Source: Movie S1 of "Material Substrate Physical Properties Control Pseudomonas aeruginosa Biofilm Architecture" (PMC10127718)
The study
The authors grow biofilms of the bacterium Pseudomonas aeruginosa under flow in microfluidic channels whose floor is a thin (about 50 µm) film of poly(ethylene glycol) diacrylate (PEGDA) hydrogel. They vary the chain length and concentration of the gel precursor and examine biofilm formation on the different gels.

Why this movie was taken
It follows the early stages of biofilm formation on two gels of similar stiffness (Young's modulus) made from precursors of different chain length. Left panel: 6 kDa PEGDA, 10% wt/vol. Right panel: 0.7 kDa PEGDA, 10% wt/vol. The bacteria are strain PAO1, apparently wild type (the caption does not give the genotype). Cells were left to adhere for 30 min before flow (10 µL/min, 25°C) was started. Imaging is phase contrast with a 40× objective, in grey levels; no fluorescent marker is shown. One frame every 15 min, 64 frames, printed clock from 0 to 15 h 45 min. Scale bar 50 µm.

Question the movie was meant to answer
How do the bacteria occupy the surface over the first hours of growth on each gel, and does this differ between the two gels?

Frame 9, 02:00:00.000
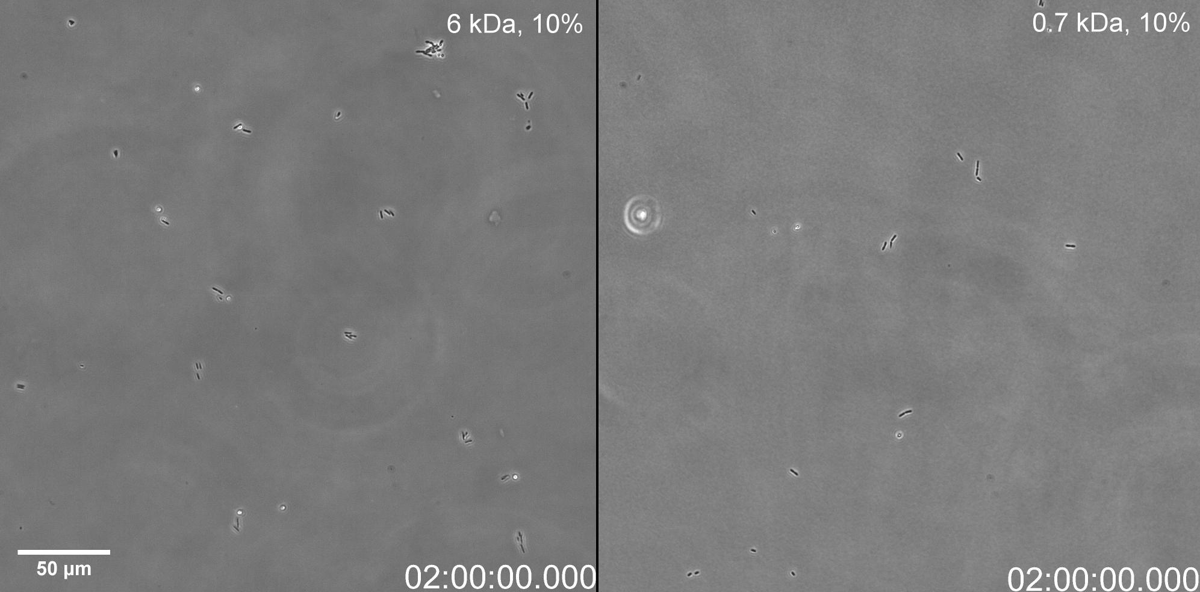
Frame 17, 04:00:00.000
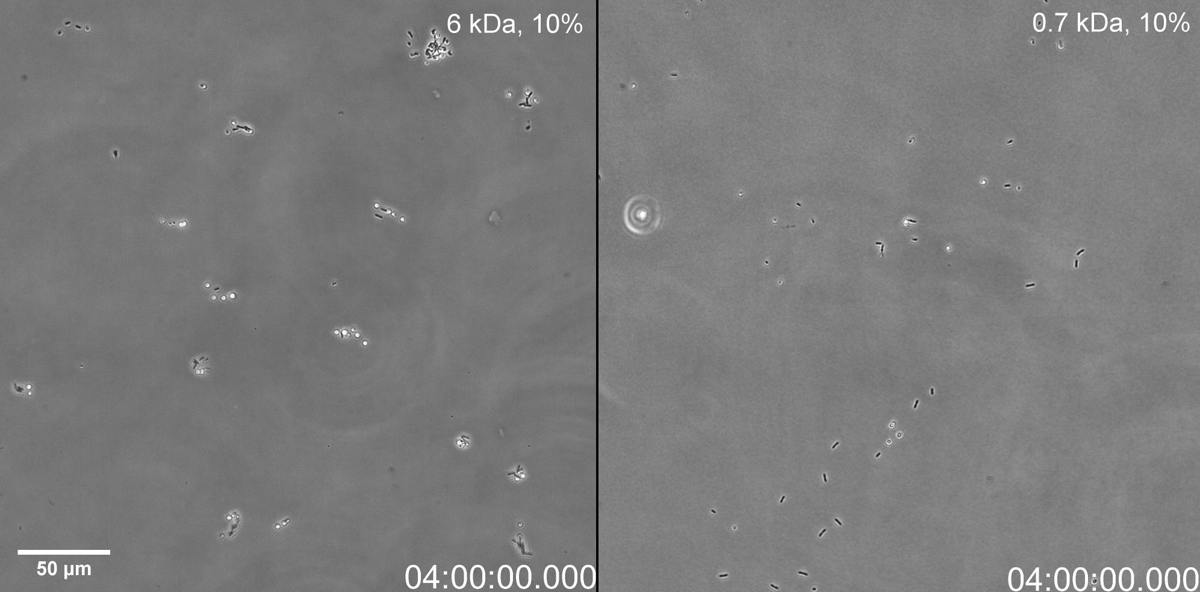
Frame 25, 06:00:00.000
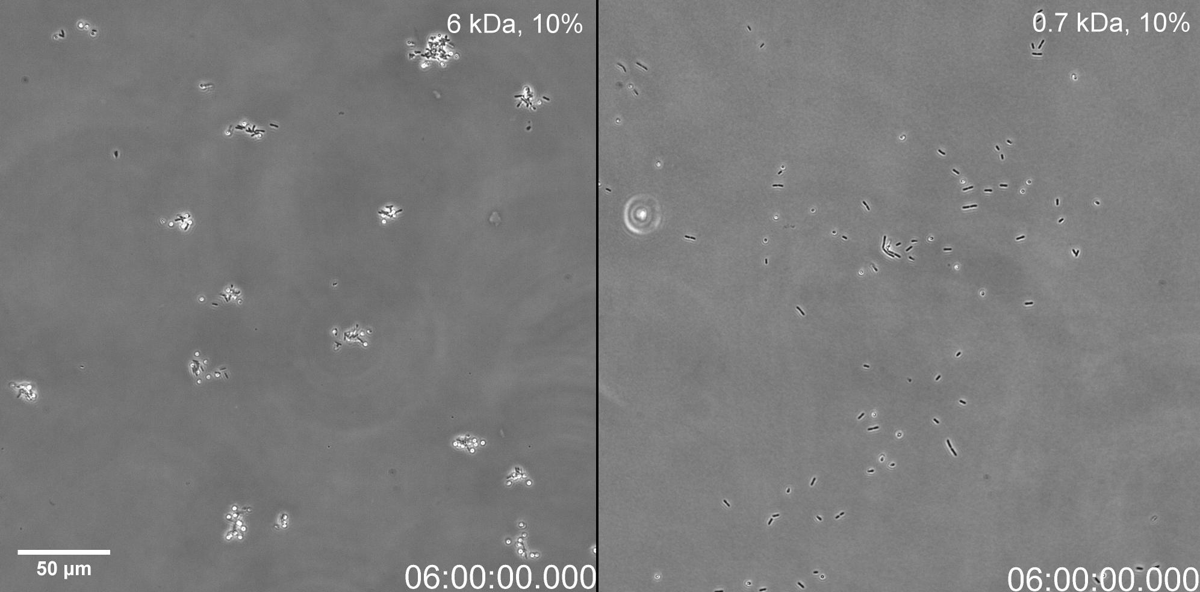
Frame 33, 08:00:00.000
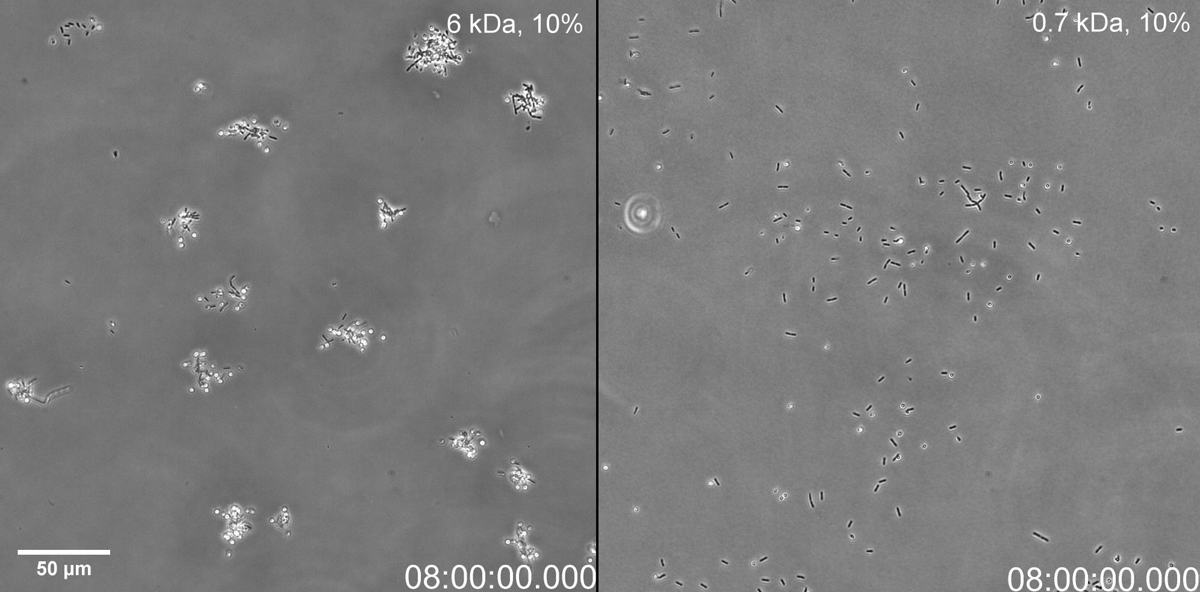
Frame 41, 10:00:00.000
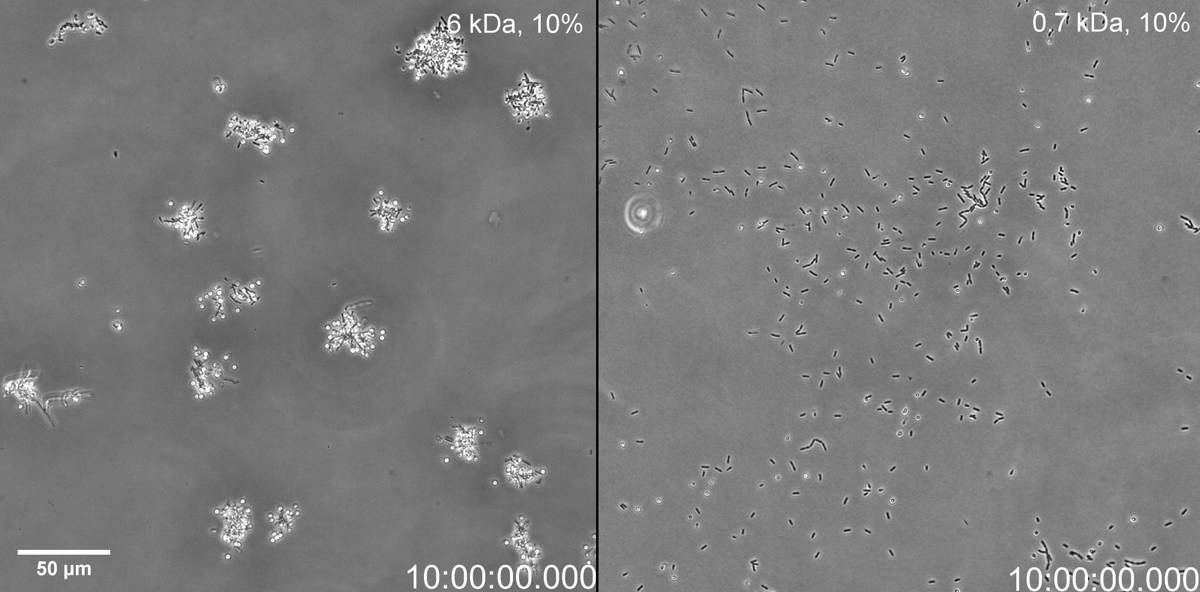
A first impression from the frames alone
Groups contract while growing, hinting that cells can still pull on each other on the gel where they do not spread. Seen: the centre-right row, roughly 14 µm long at 04:00, draws into a smaller rounded clump by 05:45 although cells were being added. The lower-left group goes from scattered upright and lying cells at 04:00, to an open ring at 04:45, to a tighter clump by 05:15 to 05:45. Growth alone should lengthen a row. Inference: pili may still retract on 6 kDa and grip neighbours or matrix, while gripping the gel too weakly to spread the cells. This would favour altered surface traction over a general shut-down of twitching, the point the summary leaves open. Tilting of lying cells onto their poles could also shrink the footprint without any pulling.

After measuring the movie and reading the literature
Small bacterial groups briefly tighten, then regrow
On a soft gel where these bacteria hardly spread, 1 of 13 small groups abruptly shrank from about 22 to 13 µm across and a second tightened for about half an hour, both widening again later, while the other 11 showed no convincing shrinkage; what moved the cells was not tested.

The decisive test, a pilus mutant on the same gel filmed quickly, does not exist in this material, and the available comparison does not favour pulling. What remains is a small, real fluctuation of unknown cause.

Seen: in one field on the long-chain gel, 2 of 13 groups shortened without losing area at standard settings, and only one (centre right) did so at every threshold. That group first lengthened, from 15 to 23 µm, then fell to 12 µm between 05:00 and 05:30 while its area rose from 75 to 81 µm². Two upright cells flanking a clump ceased to be separate objects within one 15-minute interval. It was back to 19-20 µm about an hour later. The lower-left group fell from 22 to 14 µm for two frames, then widened again to 22 µm by 05:45, contrary to the reader's description. From 04:00 to 05:45, 12 of 13 groups had increased hull area. The field does not drift.

Not seen: why. In the first group, disappearance from both sides argues against flow, and the right-hand cell is too distant for tipping alone. But it may have left: area rose slightly while summed contrast fell 5%, and neither is a cell count. In the second group both area and contrast fell at 05:15.

The same criterion applied to retraction-deficient deltapilTU groups is met in 1-2 of 6 windows, against 2-3 of 13 in wild type, although the mutant is on the other gel and its drops coincide with passing cells and folding chains. Under a stricter rule no mutant window drops by 3 µm while the two wild-type groups do at some thresholds; with six windows this is suggestive only. The second 6 kDa panel is the same field, so there is no replicate.

The simplest account is short-range rearrangement, perhaps with residual twitching. The paper's speed on this gel, 0.06 µm/min, is low, and not distinguishable from the mutant in deltafliC.

The paper describes growth by division and local attachment and, in the parts read, no contraction. It already proposes weak pilus attachment to large-mesh gel and finds no cAMP or c-di-GMP difference. Its Fig S1C shows that cells without pili also form compact domes on this gel, so pulling is not needed for that shape. Pilus-driven contraction is established in gonococci, and P. aeruginosa pili contract mucus.

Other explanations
(1) Pili pulling neighbours or matrix together: about 0.12. For: A's outliers vanish from opposite sides in one interval without area loss; the right one would need about 5-7 µm, too far for tipping a 3 µm cell; drops in which both later frames lie at least 3 µm below both earlier ones occur in A at 3 of 4 thresholds and in B at 2 of 4, against 0 of 6 mutant windows (largest 2.5 µm). Against: A is the only group passing at all thresholds; pass rate no higher than in the mutant, though on another gel; no label; 15 min frames; pili-less deltapilA also forms compact domes on this very gel (Fig S1C i), so pulling is not needed for the compact architecture.
(2) An outlier detaching while another topples: about 0.17. For: some cells detach under shear on 6 kDa in the paper's test; summed contrast falls 5% in A at frame 22 (18993 to 18041) and from 15376 to 12189 in B over frames 20-22, and B's area also falls from 63 to 50 µm² at frame 22. Against: A's area rises 75 to 78 µm² although an isolated dot is about 8 µm²; weak, as phase contrast is not additive.
(3) Tilting alone: about 0.03; explains dot-to-rod change, not the right outlier.
(4) Growth, polar adhesion and collisions alone: about 0.03; mutant chains fold and break without retraction, but this does not readily close gaps.
(5) Drift or threshold artefact: excluded for A, not fully for B.
In the mutant, drops coincide by eye with a passing cell (p1) or swinging and folding chains; so 'extent falls' is not a diagnostic of retraction.

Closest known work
Nearest: PMC4565587 (passages opened): N. gonorrhoeae pili pull cells and clusters together, which round up and lose projected area. Same phenomenon as proposed; different species, and there pili are established as the cause. PMC10393179 (passages opened): P. aeruginosa pilus retraction contracts mucus and fuses aggregates; same species, but the substrate contracts. PMC11868832 (passages opened): P. aeruginosa cells turn or stand up on contact with neighbours, on glass; no contraction. PMC10259483 (passages opened): PAO1 forms dense colonies on soft PAA and PEG gels through low twitching; no contraction found in passages read. PMC5856753 (passages opened): polar adhesion rearranges daughter cells in E. coli and P. aeruginosa microcolonies. PMC10127718: source. Left as new: only that one P. aeruginosa group (plus a weaker second) on 6 kDa PEGDA briefly shortened while its area held; cause unknown.

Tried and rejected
First crop missed the group. Group E as an alternative lower-left group: it spreads over frames 17-28. Movie S2's 6 kDa panel as a replicate: same field. deltapilTU as a clean negative: rejected, other gel, chained and elongated cells, only 6 windows, and it passes the contraction criterion in 1-2 of 6. Area and contrast as a cell count: weak, and they disagree in A. Movie S3 as a fast test: too early and covered by track overlays. My earlier idea that contraction could help seed domes: dropped after Fig S1C.

